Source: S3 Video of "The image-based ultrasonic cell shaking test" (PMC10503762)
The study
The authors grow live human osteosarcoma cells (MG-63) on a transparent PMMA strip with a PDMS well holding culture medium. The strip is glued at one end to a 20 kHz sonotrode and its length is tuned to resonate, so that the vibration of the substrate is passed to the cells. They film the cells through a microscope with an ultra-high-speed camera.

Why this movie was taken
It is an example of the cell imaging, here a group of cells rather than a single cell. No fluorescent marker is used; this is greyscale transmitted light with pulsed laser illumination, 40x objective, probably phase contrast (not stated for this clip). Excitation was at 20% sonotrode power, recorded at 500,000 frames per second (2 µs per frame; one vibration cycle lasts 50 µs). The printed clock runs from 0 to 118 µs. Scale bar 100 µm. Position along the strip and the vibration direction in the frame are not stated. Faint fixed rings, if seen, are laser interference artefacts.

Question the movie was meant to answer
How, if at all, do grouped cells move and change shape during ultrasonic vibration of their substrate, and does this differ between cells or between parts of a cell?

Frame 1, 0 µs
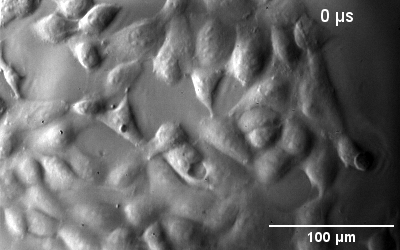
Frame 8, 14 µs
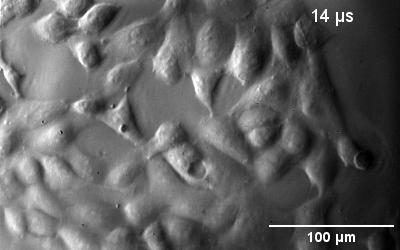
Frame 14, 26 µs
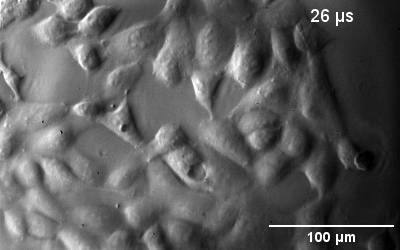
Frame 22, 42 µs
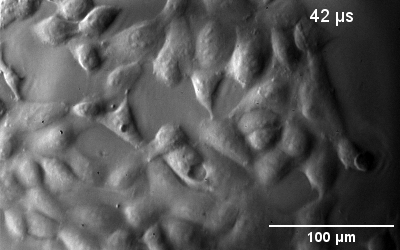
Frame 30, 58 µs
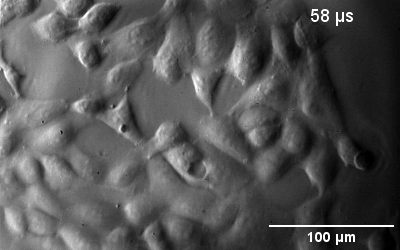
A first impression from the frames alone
Thick cell bodies follow their thin edges almost rigidly at 20 kHz, although they probably stand above the moving fluid layer. Seen: most bodies and tips share about 3 µm total travel and turn within about half a microsecond. Established: fluid only a few micrometres above the strip barely moves with it, so tall bodies feel drag and inertia with little help from the medium. Inference: a rough inertial scale (density × angular frequency squared × height squared) is a few hundred Pa for 5 µm and over 1 kPa for 10 µm, so rigid following suggests a dynamic shear stiffness clearly above that, or support from neighbours. Crowding could be mechanically important: the earlier summary reports that a single cell in another clip of this study swings only about half as far in its body as at its tips. Heights are unknown and the visible texture may lie near the base, so this is a hypothesis.

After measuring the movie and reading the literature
Most crowded cells ride the vibrating plate together
In one crowded layer of bone-cancer cells shaken 20,000 times a second, 18 of 21 tracked cell-body patches kept within half a microsecond of the thin cell tips, but touching cells in other clips lagged more, and the basic contrast with lagging single cells is already in the paper.

The tests that would settle the cause were not possible: cell height, focal planes, matched crowded and isolated cells, and junction or actin disruption. S7 and S8 were not opened.

What is seen is narrower than the first reader's claim. In this movie 18 of 21 usable body windows follow three thin tips within half a microsecond, with median lag 0.9 degrees and nearly equal amplitude. Total travel is about 3 µm. With the triangular body and the round body at the margin included, it is 18 of 23. The tips themselves scatter by several degrees, and no reliable mark on the plastic exists, so small lags cannot be separated from zero.

The exceptions are real. One lobe and a thin edge cell lag by about 1.5 µs; the dense map's slowest twentieth lags the median by about 1 µs. The round margin body moves a third as far and lags about 7 µs.

The tracker can see lag: it returns 44 degrees for the isolated S1 cell plotted as lagging by the authors. In four other clips with a reference, touching bodies lag 3.9-38 degrees, median 18, and none of 10 windows is within half a microsecond. Isolated bodies lag 29-84 degrees in 6 of 7 cases, but one lags only 8. Contact was judged by eye. Thus neighbours go with smaller lag, yet crowding neither ensures close following nor is strictly needed for nearly close following.

Why is inferred. The reader's inertial scale is arithmetically right. A simple wet-layer model gives 2-4 degrees for 5 µm at 3-5 kPa, compatible with this movie, but a 3 µm layer at 1 kPa gives only 5 degrees. Unknown height and focus therefore prevent a firm stiffness bound. Confluent cells are known to stiffen with frequency to 10 kHz, so stiff behaviour would be expected. I put cell shape and ordinary stiffness at about one half, and neighbour support close behind; these clips do not separate them.

The source paper already gives the central contrast and both explanations, inertia and missing neighbours (Fig 18). Left as new are counts for this movie, its exceptions and the mixed result across clips. I score it low: a real but mostly reported effect.

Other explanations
1) Neighbour support or junctions (the authors' second factor), about 0.4 as the main cause. For: median lag 18 deg in 10 touching windows against 43.8 deg in 7 isolated bodies. Against: 0 of 10 touching windows match S3's 3.6 deg; S5 joined cells lag up to 38 deg; one isolated S1 cell lags 7.7 deg. Shape is confounded with contact.
2) Basal texture: only the low part of each cell is tracked and tops lag unseen. Not excluded, 0.35 as a partial cause. For: one focal plane; modelled top lag is about twice the mean. Against: same type of imaging shows body lag in S1, S4, S5, S6.
3) Tracker locked to dust or rings, 0.05. For: several windows affected. Against: it would lower amplitude, yet bodies match tips and cycles repeat.
4) Different drive or strip position, 0.15. Tips move 1.5 µm here against 3.0-3.65 µm for the references in S1, S4 and S5, although the paper says all images used 20% power. A linear material would keep the same ratio and lag; nonlinearity and vertical bending are untested.
5) Viscous medium: penetration depth about 3.3 µm at 0.7 mPa s. A still fluid above fits drag on the tall round bodies; complements the main explanation, not separately tested.

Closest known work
PMC10503762 (opened): nearest. Same movies, same cluster-follows/single-body-lags result and same explanation. Left as new: S3 counts, its exceptions, the touching/isolated counts in four clips, and a conditional model.
PMC10209042 (opened, passages): microrheology in confluent HeLa cells, modulus rising as frequency to the one-half up to 10 kHz; internal beads, not substrate shaking. Passages read give no kPa value at 10 kHz.
PMC8157064 (opened, passages): theory of soft films and attached spheres on a vibrating plate in liquid; no imaging of cells.
PMC8131594 (search abstract only, not opened): rounded single cells at about 1-40 kHz with microcantilevers.
PMC9075802 (search abstract only, not opened): power-law rheology of cells to high frequency.

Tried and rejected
Whole-frame registration: locks to fixed pattern in S1 and S2. Large tri-body window (ratio 0.35), first dark-round window (residual 1.3 px) and gap specks: dust or poor fit. S6 'debris mid' failed (0.14 px); re-referenced to 'debris s'. S1 bottom tip (residual 0.9 px) and S2 top tip (2.2 px) not used; S2 debris does not move. Several S4 windows match only moderately (correlation 0.48-0.79; isolated body 0.66) because shape changes, so their lags are less exact. Rejected reading: crowding alone ensures rigid following (0 of 10 touching windows elsewhere within 3.6 deg).

